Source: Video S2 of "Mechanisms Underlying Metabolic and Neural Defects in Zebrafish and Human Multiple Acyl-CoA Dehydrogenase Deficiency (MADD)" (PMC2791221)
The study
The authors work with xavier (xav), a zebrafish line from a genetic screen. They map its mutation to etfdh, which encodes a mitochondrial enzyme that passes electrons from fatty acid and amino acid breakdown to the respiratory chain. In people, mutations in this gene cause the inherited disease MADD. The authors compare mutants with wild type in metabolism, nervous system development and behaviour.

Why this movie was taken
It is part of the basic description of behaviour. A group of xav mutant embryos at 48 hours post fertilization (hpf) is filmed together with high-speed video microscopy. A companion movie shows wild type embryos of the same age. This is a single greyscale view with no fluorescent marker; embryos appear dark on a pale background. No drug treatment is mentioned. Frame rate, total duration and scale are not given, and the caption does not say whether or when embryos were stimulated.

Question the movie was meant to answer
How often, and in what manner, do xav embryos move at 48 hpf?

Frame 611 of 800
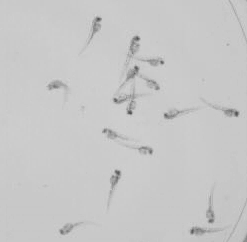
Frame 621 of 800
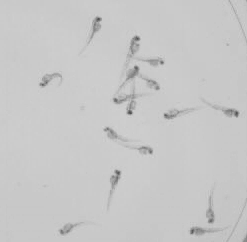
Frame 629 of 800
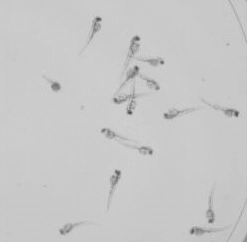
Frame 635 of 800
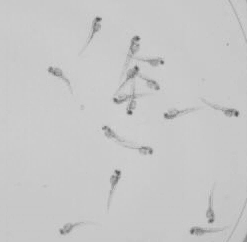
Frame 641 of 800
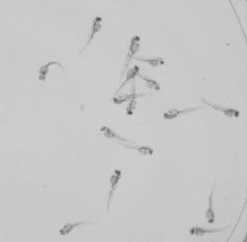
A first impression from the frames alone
A long, vigorous bout tumbles in place, with bends grouped in same-side runs instead of producing escape travel. Seen: a fast left C-bend starts loops, foreshortened postures, runs of left bends, then right bends, and a rapid switch between strong C-bends on opposite sides. After roughly 150 frames the animal ends only about half a body length from its start with a similar heading. Established: an escape normally follows the first C-bend with a counter-bend and directed swimming. Inference: the force-producing system works, but conversion into directed travel fails through poor balance, faulty left-right coordination, or failure to suppress repeated turn commands. A normal but upended embryo could do the same, and faster alternation may be missed between samples.

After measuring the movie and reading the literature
Mutant fish embryo circles and tumbles, barely travelling
One of 16 zebrafish embryos in the mutant movie thrashes for about 145 frames, circling and tipping over without strictly alternating its visible bends, and stops about half a body length from where it began, whereas the single wild-type swim in the companion movie is a quick dart out of view.

The claim in the first reading that bends are grouped by side does not survive a fair count, and the movie cannot identify a mechanism. What is solid is one embryo that swims hard and goes almost nowhere.

A two-day-old embryo normally turns its first bend into travel. In the mutant movie 1 of 16 embryos does not. Still until frame 607, it makes a left bend of about 92 degrees by frame 609, thrashes until about 751, then slowly re-extends. Its path is 306 pixels, but it ends 23-24 pixels away, about 0.6 of its 40-pixel body, with nearly its original heading. It wandered up to 1.4 body lengths, so it tumbled locally rather than strictly in place.

By frame, bend side looks strongly clustered (8 runs versus 19 expected). But one slow bend fills several frames. Counting bends, 14 events form 7 runs where chance gives 7.4 (p=0.51). So side order is compatible with chance. It is also short of perfect alternation, which would give 14 runs, although alternate frames are missing and counter-bends may be hidden. The clearest stretch is the first: four left bends with no visible right bend, while heading circles with bend side.

The other moving mutant bends to both sides, with nine peaks each, at the same sampling. That argues against a general left-right failure, although n is one. Posture loss is the favoured account because 27 of 73 samples are foreshortened. Yet foreshortened frames do not reliably accompany side reversals (4 of 7 versus 9 of 32, p=0.19), so that account is only about even. Rolling also flips left and right in a top view, and I could not recover dorsal side at this resolution.

A genotype effect is untested. The wild-type movie has one swim among about eight embryos, a dart that leaves the field within a few frames. Normal two-day embryos can burst-swim for a few seconds, so a long bout alone is not abnormal, and normal older larvae chain turns to one side across bouts.

The source paper captions this movie as reduced motility with 'spasmodic like movements' and wild type as 'darting'. Figures 1 and 6 contain no movement data, the text has no kinematic passage, and Text S1 was not available. The nearest pathway relative, the etfa mutant, is reported only with decreased touch response. The behaviour is largely what this movie was published to show; only the kinematic detail of one bout is added.

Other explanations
1. Faulty left-right alternation or repeated turn commands. For: 4 left bends in the first run with no visible right bend; 615-625 is one slow, sharp bend, so that stretch is adequately sampled. Against: over the whole bout sides are no more grouped than chance (p=0.51); the one other moving mutant bends to both sides, 9 peaks each, at the same sampling; true body side unknown after rolling; no nerve recording. Likelihood as main cause 0.15. 2. Missed bends from sampling. For: every second frame kept, frame rate unknown, swimming contractions reach about 30 Hz by 36 hpf. Against: smooth 615-625 and the sustained heading rotation. Likelihood that some counter-bends are hidden 0.5; that sampling explains the circling 0.1. 3. Normal immature swimming by an upended embryo. For: normal 2-day touch-evoked burst swims can last a few seconds, so a long bout is ordinary. Against: the 1 wild-type swim seen is a dart, but it left the field. Likelihood 0.3 (overlaps with posture loss). 4. Muscle weakness. Against: bends of about 90-130 deg; authors report muscle fibre and synapse function appearing normal. Likelihood 0.1. 5. Evoked rather than spontaneous: no probe or contact is visible at onset; vibration or a light stimulus cannot be excluded.

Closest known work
Nearest, opened: PMC2791221 (source). Same movie and claim: reduced motility, spasmodic swimming. Left as new: only the kinematic detail of one bout (circling, foreshortening, visible bends that do not strictly alternate). Others, opened passages: PMC3681725, etfa mutant dark xavier, same disease pathway, decreased touch response (data not shown), no bend or circling analysis. PMC4841782: normal larvae chain same-side turns across bouts (about 1.2 s per bout); differs in age and timescale, shows that side chains are not by themselves pathological. PMC4925712: review; bandoneon mutants contract both sides at once and shorten, unlike the one-sided bends here. PMC13642170: normal 2-day touch-evoked burst swims last a few seconds. PMC10181192: search listing only, not tested.

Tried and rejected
Same-side grouping beyond chance: apparent at frame level, gone at bend level. Link between foreshortening and side reversal: not significant. Frame rate from heartbeat: failed, since the only strong periodicity (15 frames and harmonics) looks like compression and the per-pixel test gave no usable peaks; no times or speeds in seconds are claimed. Duplicated frames: none. Visible stimulus at onset: none. Dorsal versus ventral side from enlarged frames: not resolvable. Total rotation of about 490 deg in 697-727 includes one ambiguous jump and is not relied on. Literature searches, including DCC, dbt and slc1a2b, found no open paper with this exact phenotype.

